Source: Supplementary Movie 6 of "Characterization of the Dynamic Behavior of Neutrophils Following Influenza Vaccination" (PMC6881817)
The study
The authors inject UV-inactivated influenza virus (strain A/PR/8/34) into the mouse footpad and use intravital two-photon microscopy to film neutrophils in the draining popliteal lymph node.

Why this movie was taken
It is a low-magnification view of the subcapsular sinus region of a vaccinated LysM-GFP mouse. Green is LysM-GFP (neutrophils); white is CD169-AF647 (subcapsular sinus macrophages, SSM); red is blood vessels, labelled by intravenous dextran. Blue is labelled on screen as CD21/35+ FDC (follicular dendritic cells), but the caption calls it second harmonic generation from the node scaffold, so its identity is unsure. Single panel; "Fo" marks the follicle, and two white circles are overlays added by the authors. Scale bar 50 µm. The clock starts at 0.00; its units and the frame interval are not stated. The related figure panel is given as 6 h after vaccination, probably the same recording. The last frame holds only overlays, with no image.

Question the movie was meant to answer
How are neutrophils distributed in this region after vaccination, how do they move over time, and how does this relate to the position of the macrophages?

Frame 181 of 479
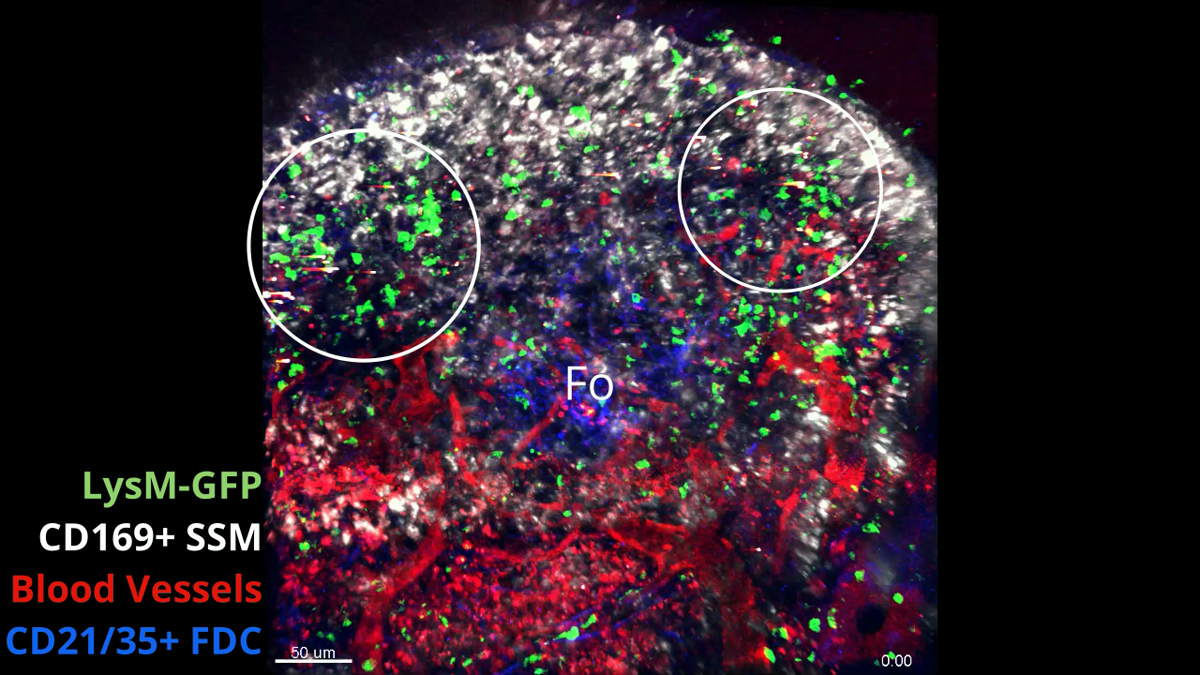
The popliteal lymph node filters lymph draining from the vaccinated footpad. Lymph enters beneath the capsule, where CD169+ macrophages lining the sinus capture particles, including virus, and can relay antigen to B cells in the follicle below. In other work, these macrophages also release inflammatory signals after influenza vaccination. Neutrophils are normally scarce in a resting node, and can arrive through blood vessels or afferent lymphatics. The recording asks where they gather, how they move and whether they follow the macrophages.

The node is already inflamed at clock zero, probably about 6 h after vaccination: many LysM-GFP cells, mostly neutrophils though some monocytes and macrophages also express LysM, are spread through the tissue. CD169+ macrophages form a dense band under the capsule. Neutrophils are concentrated in the two circled regions flanking the follicle, some packed into clumps, where the macrophage band thins toward the interior. Fewer occupy the follicle centre, whose network-like signal fits follicular dendritic cells better than capsule collagen, though its label is disputed. Neutrophils also lie beside dextran-filled vessels near the follicle's edge, compatible with entry from blood, but one frame cannot show their route. The patchy distribution suggests local attraction or retention, perhaps by macrophage-derived cues; their movement will test this.

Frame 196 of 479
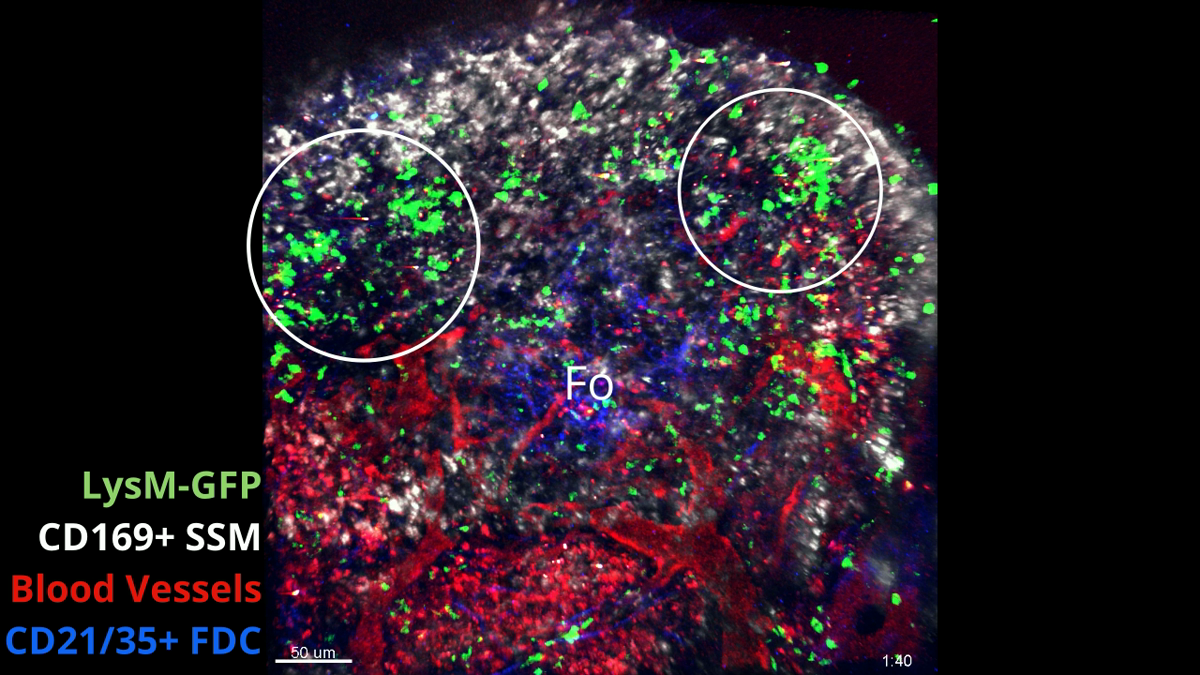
Neutrophils are gathering into swarm-like clusters rather than wandering evenly. Beside the follicle, in the circled region that held mostly separate cells, they draw together step by step into one dense, elongated aggregate along the inner edge of the macrophage band. In the opposite circle, the existing clumps enlarge into several groups. A smaller group forms within the macrophage layer between the two, while cells in the follicle stay mostly dispersed.

The macrophage network keeps its broad layout, so the neutrophils are reorganizing around a comparatively fixed tissue. Its capsular CD169 signal nevertheless dims by about a quarter, smoothly from the first images, which could mean label bleaching, a settling depth or early macrophage loss. In other tissues, clustered neutrophils release leukotriene B4, which recruits neighbours and makes a swarm self-amplifying (PMC7372224); that probably contributes here, perhaps started by virus-laden or dying macrophages, but neither signal nor trigger is labelled. Apparent neutrophil signal also rises, suggesting cells join from outside the imaged depth, although a focus shift could contribute. Some neutrophils remain against dextran-filled vessels, but no vessel crossing can be resolved.

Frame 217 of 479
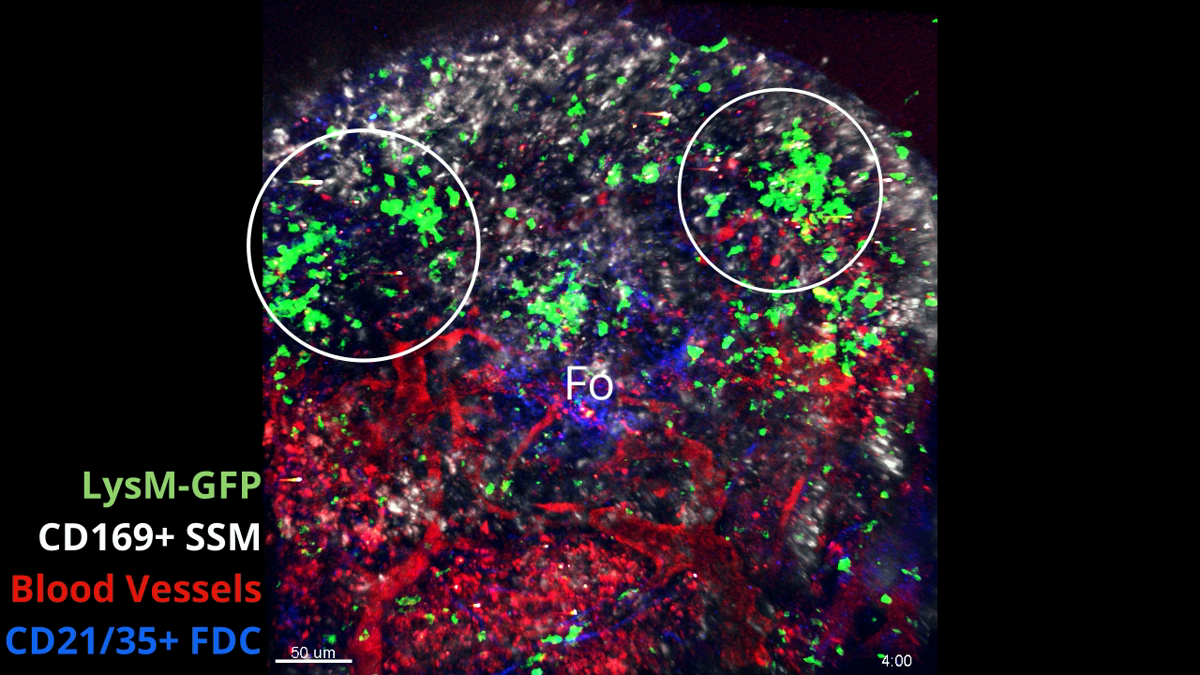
A third neutrophil focus has formed at the outer edge of the follicle, where cells were scattered before. A few gather there first, then the group builds into a loose cluster and persists. It sits beneath the densest CD169+ band, so swarming is not restricted to the thickest macrophage layer; a local cue, perhaps a dying cell or displaced antigen, could seed it, but none is visible.

The older swarm beside the follicle broadens from a strip into a ragged mass, with separate cells along its inner fringe. This fits continued recruitment, though some could be leaving. In the opposite region, neutrophils consolidate into two main clumps with sparser tissue between them, as expected if competing centres draw from a shared pool. More neutrophils also appear around the vessel at the follicle's flank, a possible supply from blood. Vessel outlines change too, most clearly at the end, so a depth shift may exaggerate the late gains.

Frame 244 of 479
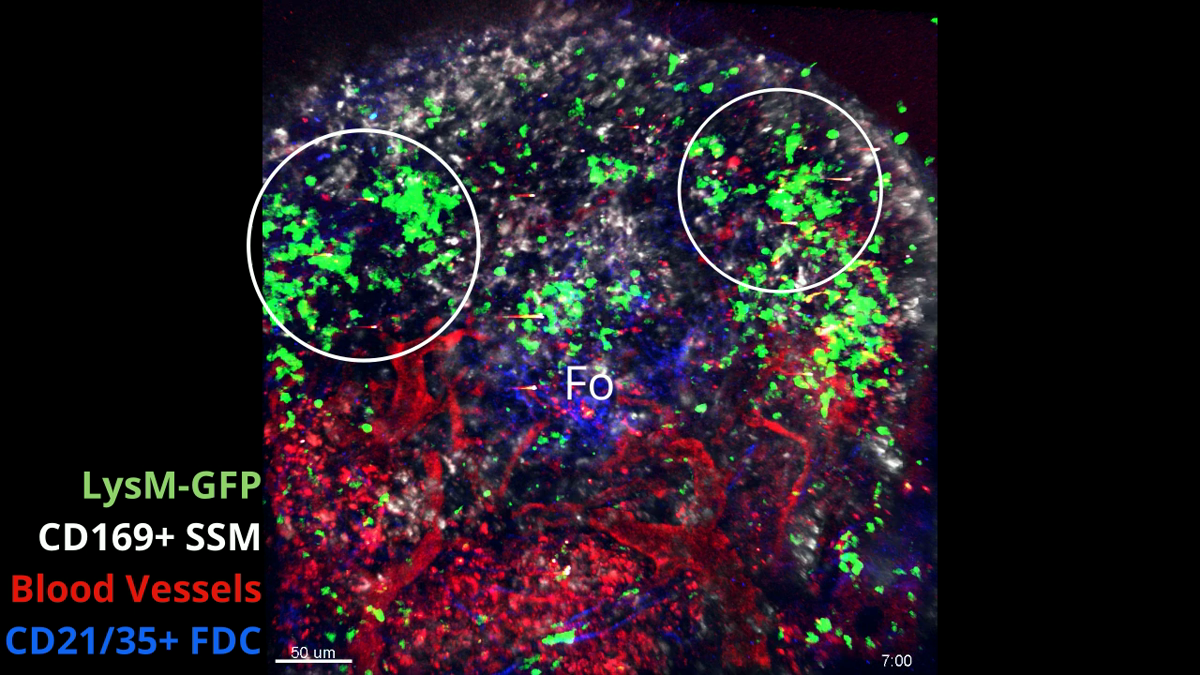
Neutrophils in the older swarm are loosening while a neighbouring group grows. In the circled region that held the ragged mass, the compact core breaks stepwise into smaller groups and single cells, yet the neutrophil-covered area inside the circle stays nearly constant, so the cells mostly spread out locally and no net departure shows. Just deeper, at the vascularized flank of the follicle, scattered neutrophils merge into a dense aggregate that covers nearly twice the area by the end, and cells fill the gap between the two. Because the older site shows no matching loss, fresh entry from the nearby vessels or from deeper tissue probably feeds the new aggregate at least in part. A weakening attractant, or a competing source, could loosen the older core. Overlap with dextran may only reflect cells stacked in depth.

In the opposite circle, both clumps enlarge, the inner one first tightening, then expanding. The follicle-edge cluster peaks at about 5:00, then becomes slightly looser, and a small group gathers within the macrophage band.

Capsular CD169 signal fades further, to about half its starting level by 7:00, while the network deeper toward the follicle fades much less. Bleaching, depth drift or macrophage loss could cause this, so macrophage density cannot yet be used to explain where swarms form.

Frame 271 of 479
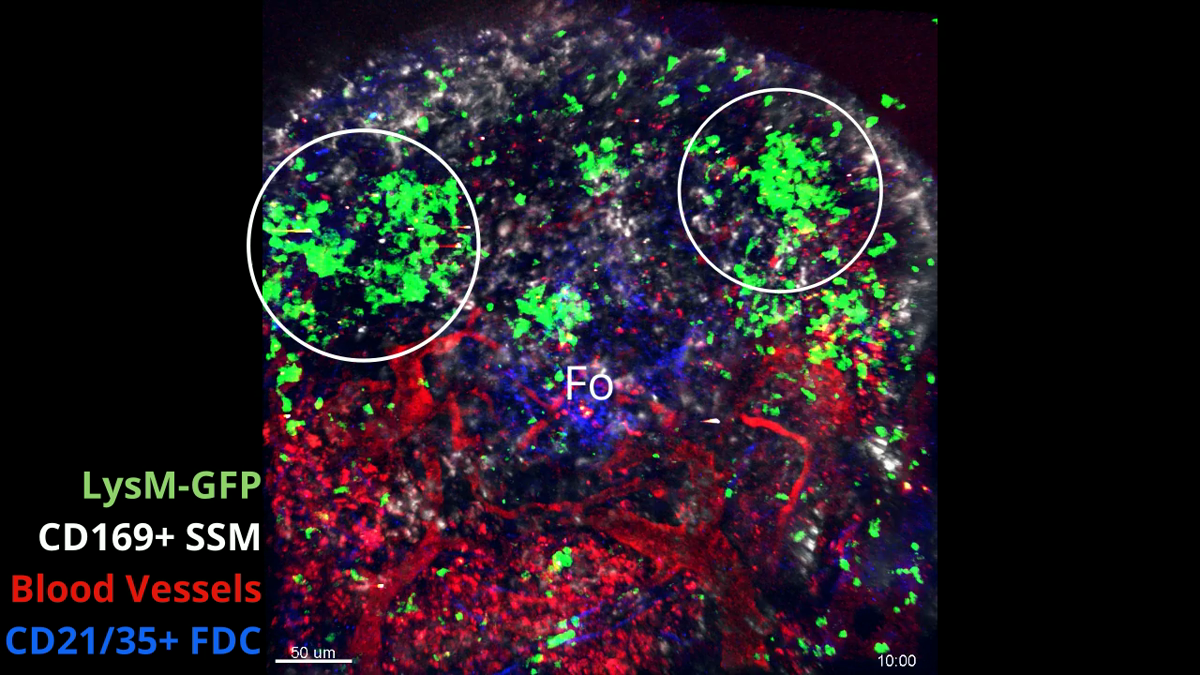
Neutrophils are swarming again at the site where they had loosened. In the circled region beside the vascularized flank, loose groups first align into a strip, then condense from about 8:20 into one compact mass that persists to 10:00. Over the same period the deeper flank aggregate thins by about a third, exposing the dextran-filled vessels beneath it. The area it loses is similar to the area the swarm gains, so the two centres may exchange cells, though no path between them can be traced and a tilt in depth could contribute. My suggestion that the first swarm's attractant was fading now looks too simple: the site probably kept or regained its pull, perhaps through a new round of neutrophil relay signalling.

Neutrophils at the follicle's outer edge also pull together, as the cells scattered beside their cluster dwindle. The opposite circle gains more neutrophils than either, its cover rising by about a third as the inner clump extends deeper until it nearly meets the outer one. CD169 signal along the capsule keeps fading, but smoothly and without any step when the swarm re-forms, so it does not mark the timing of the swarm.

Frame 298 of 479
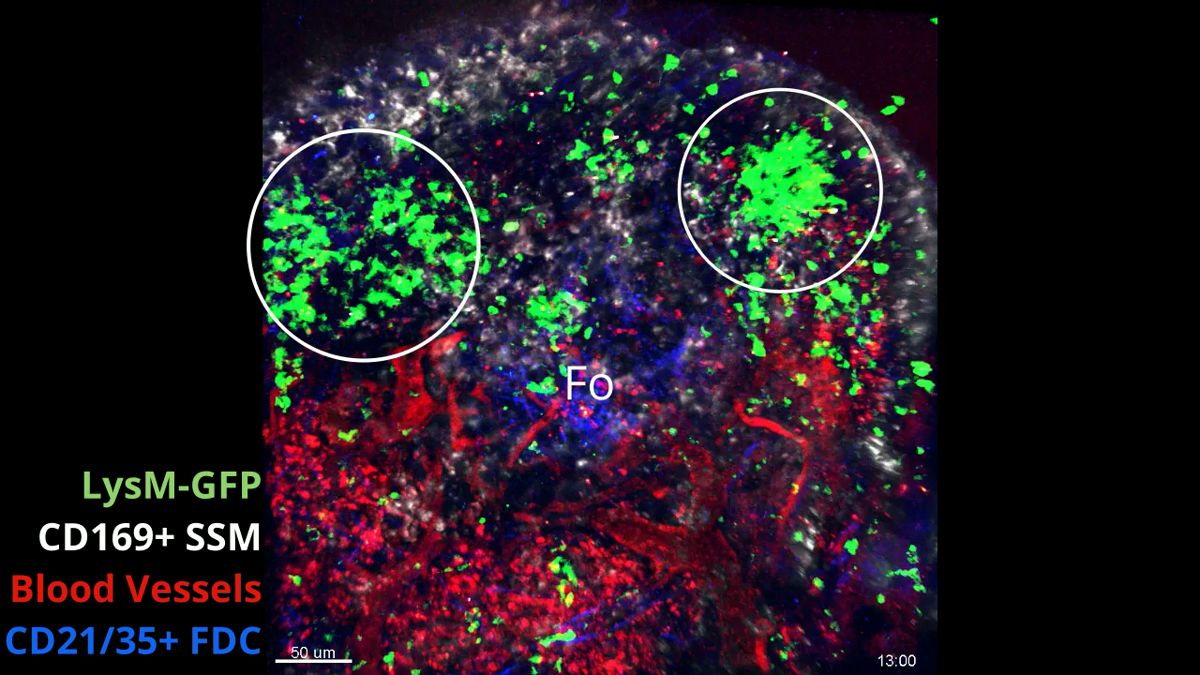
The swarm beside the vascularized flank is entering a tight clustering phase while most other neutrophil groups loosen. Its ragged, elongated mass first keeps a tail of cells pointing toward the deeper flank. By 11:20 the tail has mostly gone and the core has rounded up, and by 13:00 the neutrophils are packed so densely that few can be told apart. The swarm also grows by about a third. The flank aggregate thins further, so it may feed this swarm, but it loses less than half the area the swarm gains and other sources must contribute. Relay signalling such as leukotriene B4, with integrin-dependent adhesion in the core, probably drives the packing, as in swarms elsewhere.

In the opposite circle, both large clumps open by 11:00 into a mesh of small groups that stays in the same territory, so cohesion falls without obvious dispersal. The follicle-edge cluster shrinks, and the group within the macrophage band loosens. Swarms therefore seem to run on local rather than node-wide timing. CD169+ macrophages largely keep their layout; their slight further dimming along the capsule could reflect bleaching or a depth shift.

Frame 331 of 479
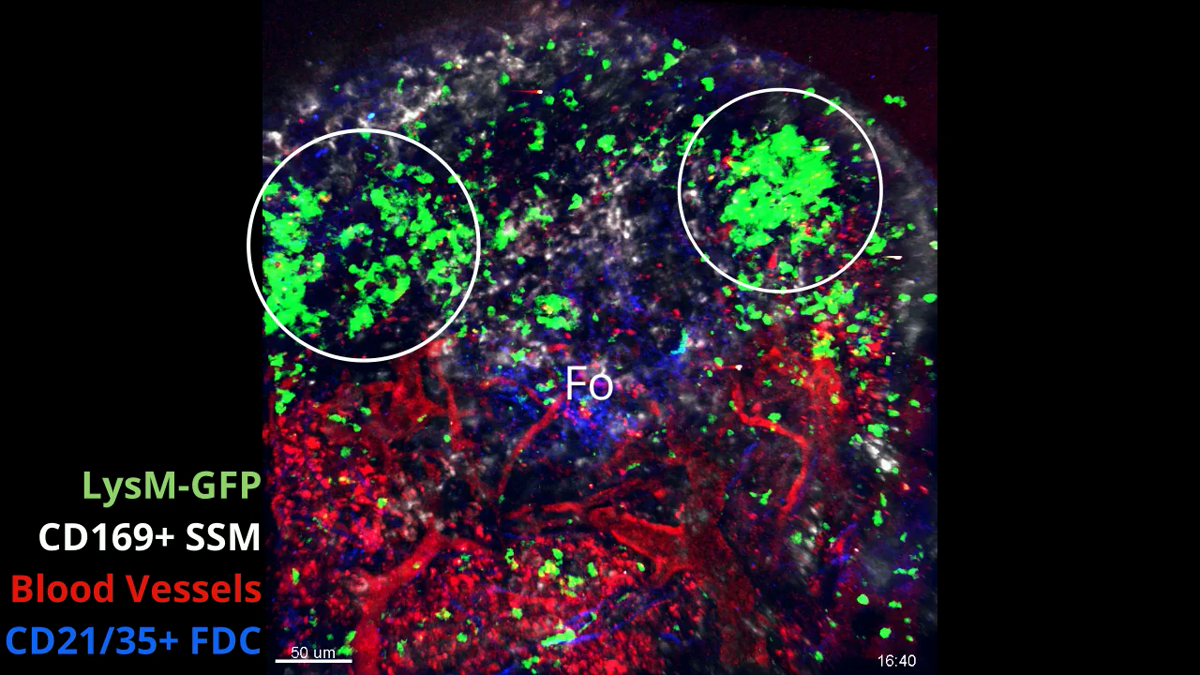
Neutrophil swarms are now diverging even within one territory. In the circled region away from the vascularized flank, the outer group closes its gaps from about 14:00 and fuses into a dense strip by 16:40, while its inner neighbour stays an open mesh of small groups around a nearly empty centre. The outer group's renewed cohesion, after both had loosened, again suggests that swarm signals rise and fall locally. The inner mesh keeps nearly the same cover, so it is not visibly being drained into the strip.

The opposite swarm keeps growing, by about a fifth in area, and does so mostly by adding neutrophils at its margin: the edge becomes more ragged but the centre stays almost as filled as at 13:00. Neutrophils still surround the vessels below it at unchanged density, so that pool has not emptied into the swarm. The group in the macrophage band disperses into single cells. The follicle-edge cluster loses about two fifths of its area and is left as a small knot, so this swarm is shrinking while its larger neighbour recruits.

Capsular CD169 signal continues its slow, smooth decline, which cannot be read as macrophage loss alone.

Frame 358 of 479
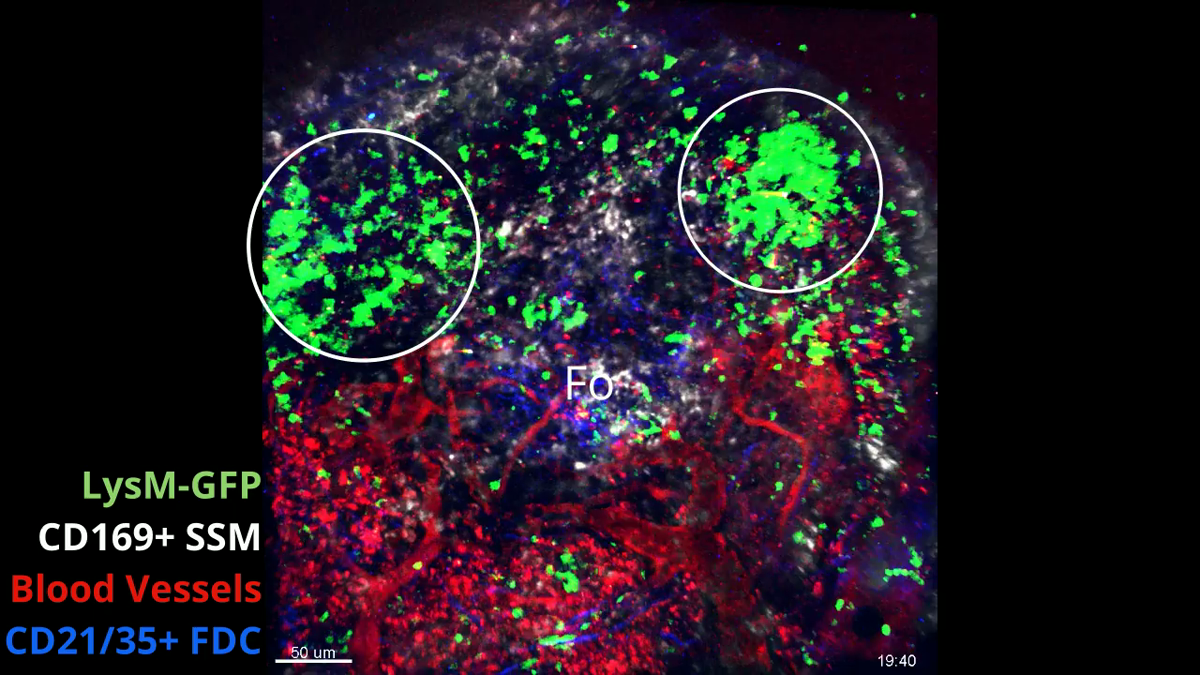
Neutrophils in the circled region away from the vascularized flank are filling the gap between their separate centres. The outer strip stays dense, but from about 18:00 cells occupy the nearly empty space beside it, and by 19:40 strands bridge the two groups into one shared mesh. Because the strip does not thin as the gap fills, the bridging cells more likely come from the inner group or from outside the imaged depth. Probably the attractant fields of the two centres now overlap.

The opposite swarm holds its place and its dense core throughout and enlarges only slightly, its deeper edge still ragged. Such persistence suggests continued local signalling and adhesion, with arrivals slightly exceeding losses. The follicle-edge knot opens into a loose group.

Within the follicle, CD169 signal rises gradually from about 17:40, and small LysM-GFP cells or fragments gather along its edge from about 18:40. They could be macrophages or material moving inward, followed by neutrophils or monocytes. The blood vessel beside this patch also begins to brighten, however, so a local tilt that brings deeper tissue into view could produce both.

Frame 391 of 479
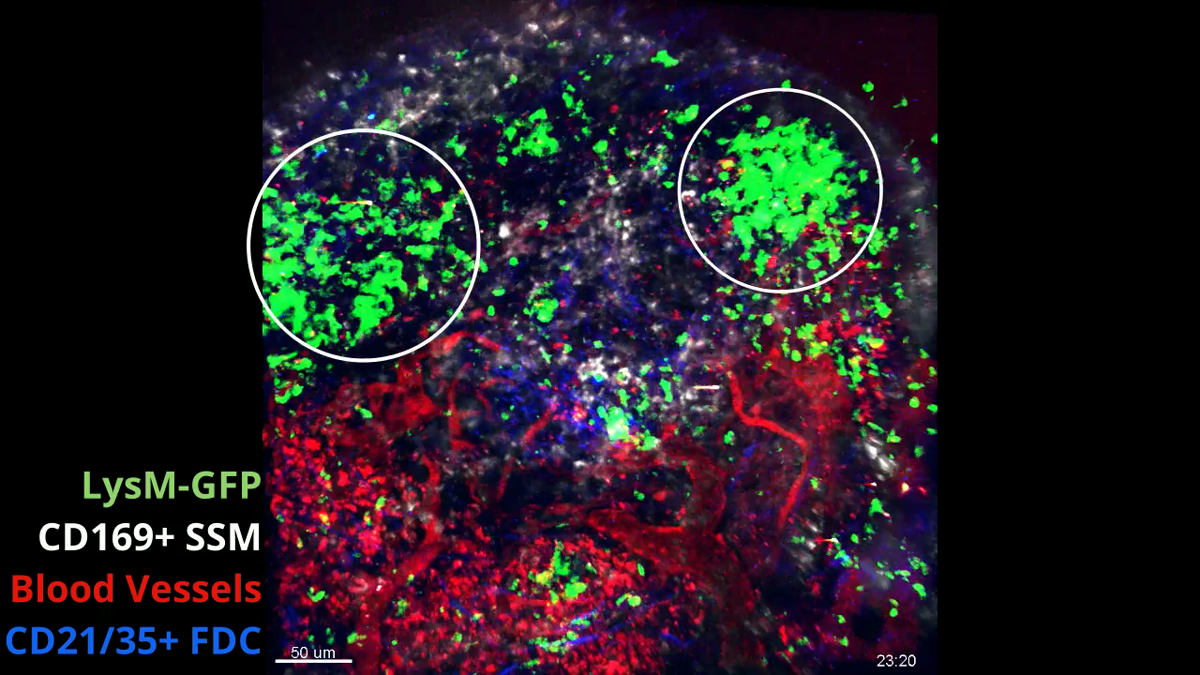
Neutrophils are now gathering at a new site deep in the follicle, beside the CD169 patch that has been building there. From 20:00 small LysM-GFP cells collect along it, and by about 21:20 some merge into a bright clump that then stops growing while others stay scattered around it. Macrophage material or antigen there may attract them, although LysM-expressing monocytes or macrophages could also contribute. The neighbouring vessel brightens strongly until about 21:00 and then partly fades, so a local depth change may account for some of the gain in both signals; cells merging into one clump within the view are better evidence of real gathering.

The group beneath the capsular macrophage band also condenses, by 21:20 to 22:00, and the loose follicle-edge group shrinks into a knot. The large swarm beside the vascularized flank keeps its site, size and packing, with small gaps opening and closing inside it but no sustained spreading. The opposite territory remains one shared mesh, its cells rearranging locally.

A large swarm therefore stays stable while small ones form and shrink nearby, consistent with local signals. Capsular CD169 signal changes little over this interval.

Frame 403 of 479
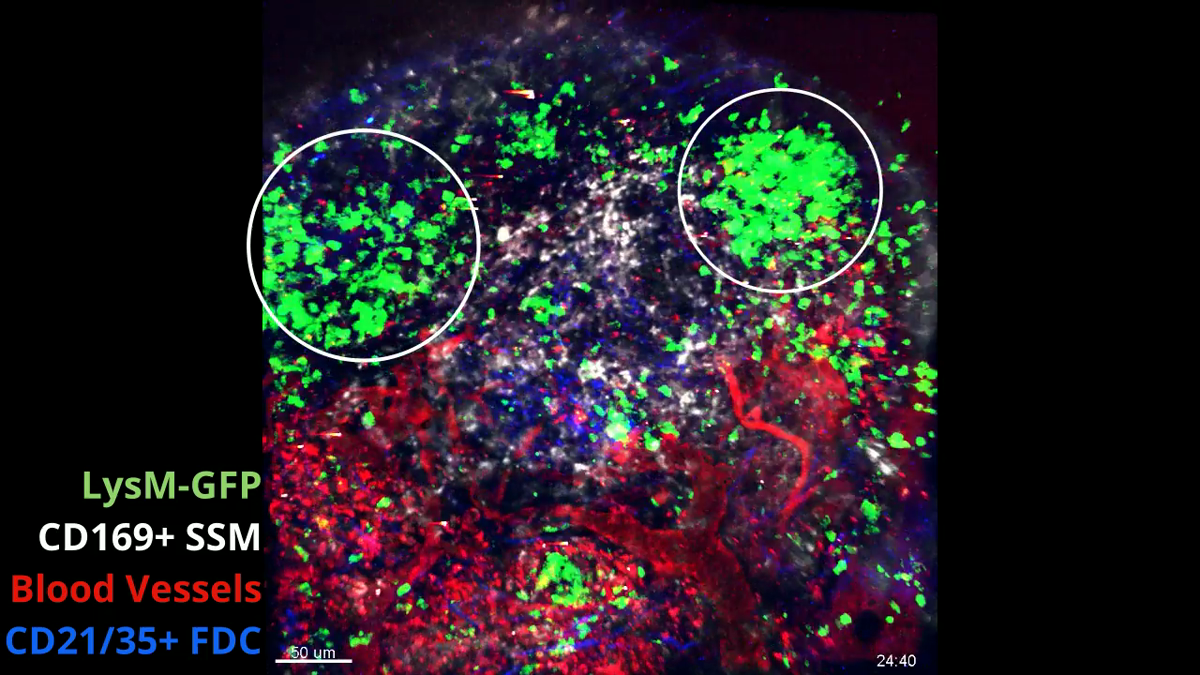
Neutrophils beside the vascularized flank are adding to their swarm rather than packing more tightly. The mass enlarges by nearly a fifth, spreading most along its deeper edge, while the small gaps inside it persist and the centre stays about as filled as before. Some of this gain precedes 24:20, so recruitment probably contributes, perhaps from the neutrophils that remain around the vessels below and along the outer margin. The rest coincides with an abrupt change in depth and cannot be trusted.

A separate group among the dextran-rich tissue deep to the follicle also draws into a compact clump that gains cells before and during that change. Dextran-laden phagocytes there could be the source of attraction, but that is a guess. The opposite territory stays a mesh of small groups, its outer strip thinning as cells fill the centre, and the deep follicular clump neither grows nor shrinks clearly.

CD169 signal brightens abruptly across the follicle between 24:00 and 24:40, with the whole tissue image shifting slightly, while the capsular signal fades. Macrophages could not cross this distance together in under a minute, so a depth shift explains it better than migration.

